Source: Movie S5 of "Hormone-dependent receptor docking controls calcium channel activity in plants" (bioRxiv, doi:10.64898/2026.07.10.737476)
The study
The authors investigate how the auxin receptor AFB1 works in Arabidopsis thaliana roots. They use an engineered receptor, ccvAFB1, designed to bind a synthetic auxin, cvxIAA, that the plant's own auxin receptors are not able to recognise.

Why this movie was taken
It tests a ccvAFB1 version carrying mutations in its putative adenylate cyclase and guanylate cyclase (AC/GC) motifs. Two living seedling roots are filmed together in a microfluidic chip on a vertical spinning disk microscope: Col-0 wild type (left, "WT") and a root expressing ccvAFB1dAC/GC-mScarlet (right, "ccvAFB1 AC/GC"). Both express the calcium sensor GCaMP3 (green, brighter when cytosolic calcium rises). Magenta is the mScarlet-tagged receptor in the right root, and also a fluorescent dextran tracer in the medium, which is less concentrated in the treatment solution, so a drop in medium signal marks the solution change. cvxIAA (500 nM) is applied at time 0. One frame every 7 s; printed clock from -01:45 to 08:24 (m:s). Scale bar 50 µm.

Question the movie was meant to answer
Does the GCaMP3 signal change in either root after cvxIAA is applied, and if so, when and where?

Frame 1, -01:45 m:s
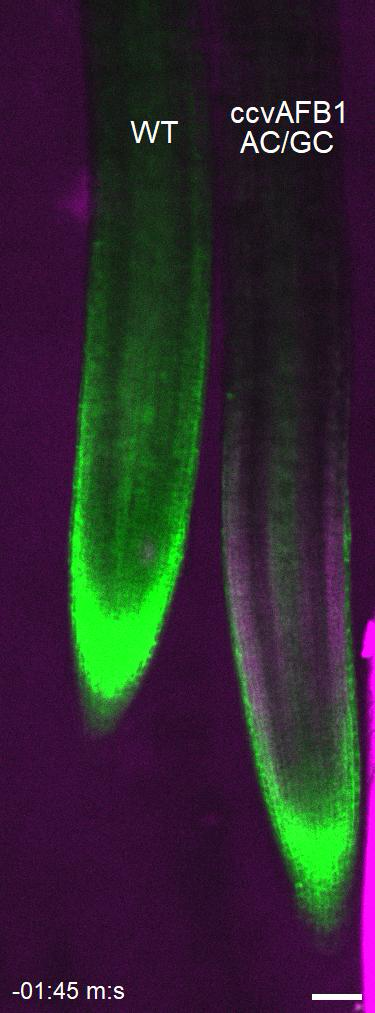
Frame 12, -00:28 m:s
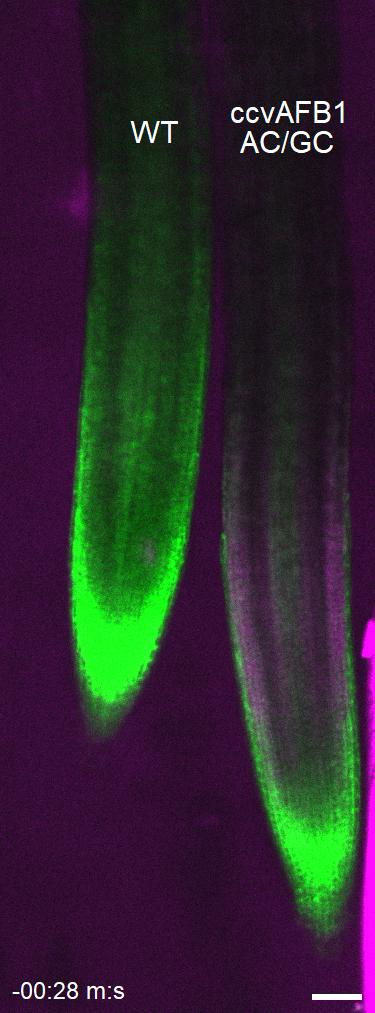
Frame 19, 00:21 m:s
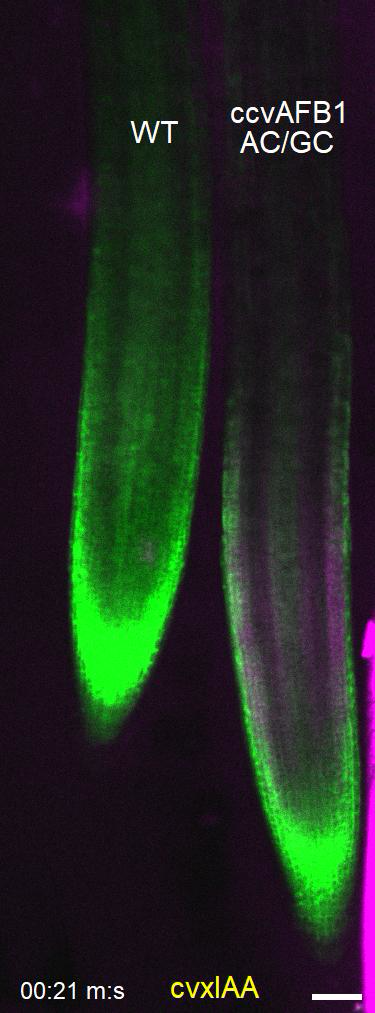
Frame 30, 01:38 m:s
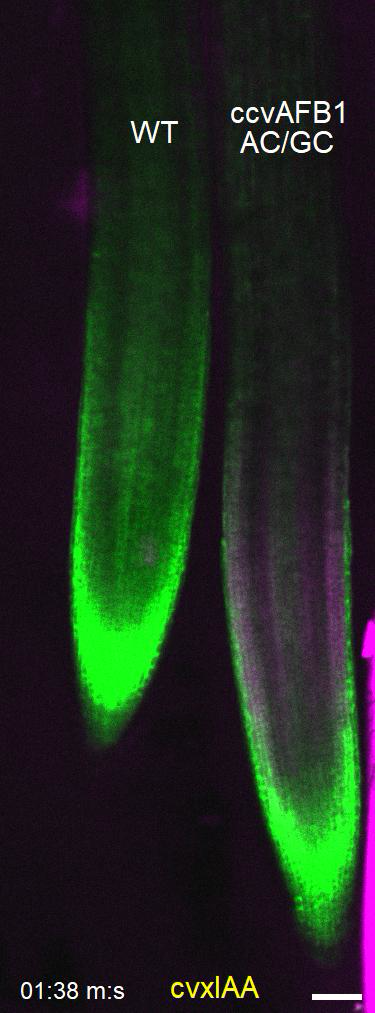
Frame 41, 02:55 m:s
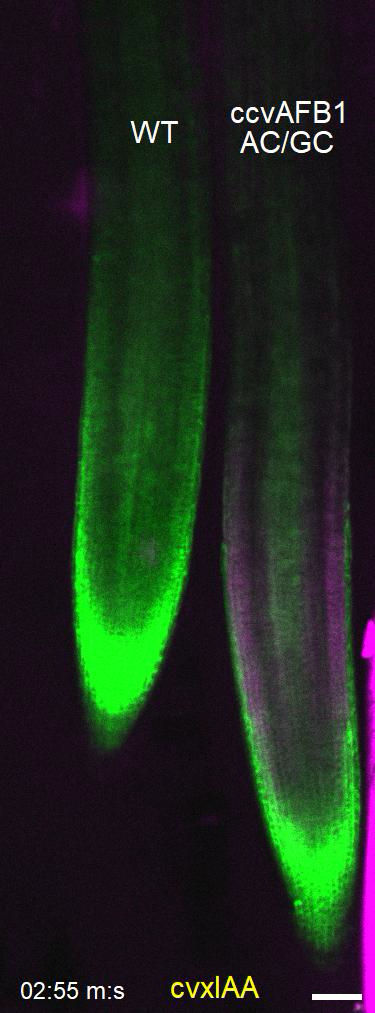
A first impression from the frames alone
The outer transient runs toward the tip although the ligand solution reached the tip first. Seen: in frame 15 the dextran signal drops first around the tips, yet GCaMP3 peaks first in the transition and early elongation zones (about 00:28 to 00:35), then beside the meristem (about 00:49) and later near the cap (about 00:56 to 01:17). Transition-zone cells also recover first. Inference: delivery order cannot produce this. Either a signal travels rootward or excitability and kinetics are graded with cell age, fastest in cells entering elongation. Near-simultaneous onset with different times to peak would favour graded kinetics.

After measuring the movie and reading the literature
Calcium pulse slows toward the root tip
In the two roots that could be examined, switching on an engineered auxin receptor gave a calcium pulse that peaked later and lasted longer beside the meristem than in the older outer cells above it, more like a stretched pulse than a delayed one, so an apparent run toward the tip need not be a travelling signal.

When cvxIAA reaches a root carrying the engineered AFB1 receptor, outer cells give a calcium pulse that peaks first where cells enter elongation, then beside the meristem, then near the cap. The first reader saw this correctly. On 4 of 4 flanks (two roots, two movies) the meristem peaks and recovers later: peaks go from 34 to 47 s and 28 to 51 s in the main movie, and from 22 to 44 s and 33 to 59 s in Movie S1 with the intact receptor. Each receptor version is one root. Wild-type flanks show no such pulse outside their lowest, clipped and moving bins.

What has not been tested comes first. Faster or local ligand delivery, quicker imaging and more roots would be needed to name a cause, and the files cannot supply them.

The premise that solution reached the tip first is only partly right. It did on the left flank (half-drop 4.4 s at the meristem against 7.0 s above), but beside the chip wall the meristem came later (12 against 6.6 s). The tracer also changed more slowly beside the meristem on all four flanks, by 1.1 to 1.6 times, and on the main right flank that equals the slowing of the calcium pulse. Delivery therefore contributes. Alone, arrival difference explains little (R2 0.08 to 0.53), and on the other three flanks the ramp slows less than the pulse does.

A travelling pulse of fixed form should shift in time; a slower cell should stretch it. A stretch of 1.5 to 1.9 about the 20% tracer drop fits 4 of 4 flanks (R2 0.94 to 0.996) better than a free shift (0.81 to 0.91). Over three arrival definitions it wins 11 of 12 comparisons, losing on Movie S1's left flank. Against this reading, 20% rise is 10 to 15 s later on 3 of 4 flanks, so onset is near-simultaneous on only one, and a wave that broadens is not excluded. Receptor brightness does not explain the order.

I read the run toward the tip as mainly a difference in tempo between zones. Why is untested: cell geometry, channel or pump density, uptake and root-cap access are all possible, and depth measurements on the root-cap idea conflict. Cells above the elongation zone decay slowly again, so age alone is not the rule.

The paper calls the response instantaneous and measures one zone; its Fig. 1B kymograph appears to lean without comment. The nearest paper opened already reports tissue-specific auxin calcium kinetics. What remains new is the axial stretch, in two roots.

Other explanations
1. Rootward travelling signal, about 12%. For: ordered peaks on 4 of 4 flanks, later 20% rise on 3 of 4. Against: fixed-form shift fits worse. A one-step against a linear peak profile did not settle it; linear was better on 3 of 4 flanks, which is against sharp zone boundaries and compatible with a wave. A wave that broadens is not excluded.
2. Bulk delivery, about 13% as main cause. Arrival difference alone fits poorly (R2 0.08-0.53) and on 2 of 4 flanks the tracer does not arrive later at the meristem by half-drop (main L earlier, S1 R within 0.4 s). But the ramp is slower there on 4 of 4 (x1.1-1.6), and on the main right flank peak time and tracer half-drop correlate 0.85 (0.02, -0.53, -0.78 on the others). Ramp slowing is below the stretch on 3 of 4 flanks (1.2, 1.1, 1.2 against 1.5, 1.9, 1.8). Dextran is only a proxy for the small ligand.
3. Slow ligand access through root cap or mucilage, or zone-dependent uptake, about 12%. For: on S1 R inner layers half-rise a few seconds later than outer ones. Against: on main R at y 580 the deeper layers peak earlier, not later; added low-pass filter is worse than stretch on 4 of 4 flanks.
4. Imaging artefact, about 3%: clipping removed, WT lacks it outside moving bins.
Percentages are judgement; 2 and 3 may contribute together with the main reading.

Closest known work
Nearest: PMC6650080 (opened by keyword passages): auxin (NAA, YC3.6) gives tissue-specific calcium kinetics in root cap, epidermis and vasculature. Same: kinetics differ by tissue. Differs: the passages read do not compare epidermal timing along the axis with ligand arrival or test stretch against shift. Left as new: the axial stretch on 4 flanks of 2 roots with an orthogonal AFB1 ligand.
PMC5862985 (opened): IAA injected into a root hair; calcium wave then runs tipward in the stele at 1.56 cm/h. Same order; local source and true propagation differ.
PMC7503278 (opened): ATP signatures in UBQ10:GCaMP3 described as identical across zones; different stimulus.
PMC10286661 (opened): eATP wave from the apex; warns that superfusion confounds order.
PMC10414970 (opened): AUX1-AFB1-CNGC14 sets transition-zone surface pH; not calcium timing.
PMC11427834 (opened): review, no axial timing in passages read.
PMC7611683 could not be read; Shih 2015 and Monshausen 2011 not read, so an earlier report is possible.

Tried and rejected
Delivery difference alone: poor fit on 4 of 4 flanks, though a slower ramp remains open. Receptor abundance: wrong sign on 3 flanks, none on 1. Single low-pass filter: worse than stretch on 4 of 4, narrowly on main L. Step against linear profile: no support for a step in peak time on 3 of 4. Solution reached the tip first everywhere: false on main right. Near-simultaneous onset: 1 of 4. 4-SD onset: unstable, not used. S1 drift estimate failed. Timing near the cap discarded.

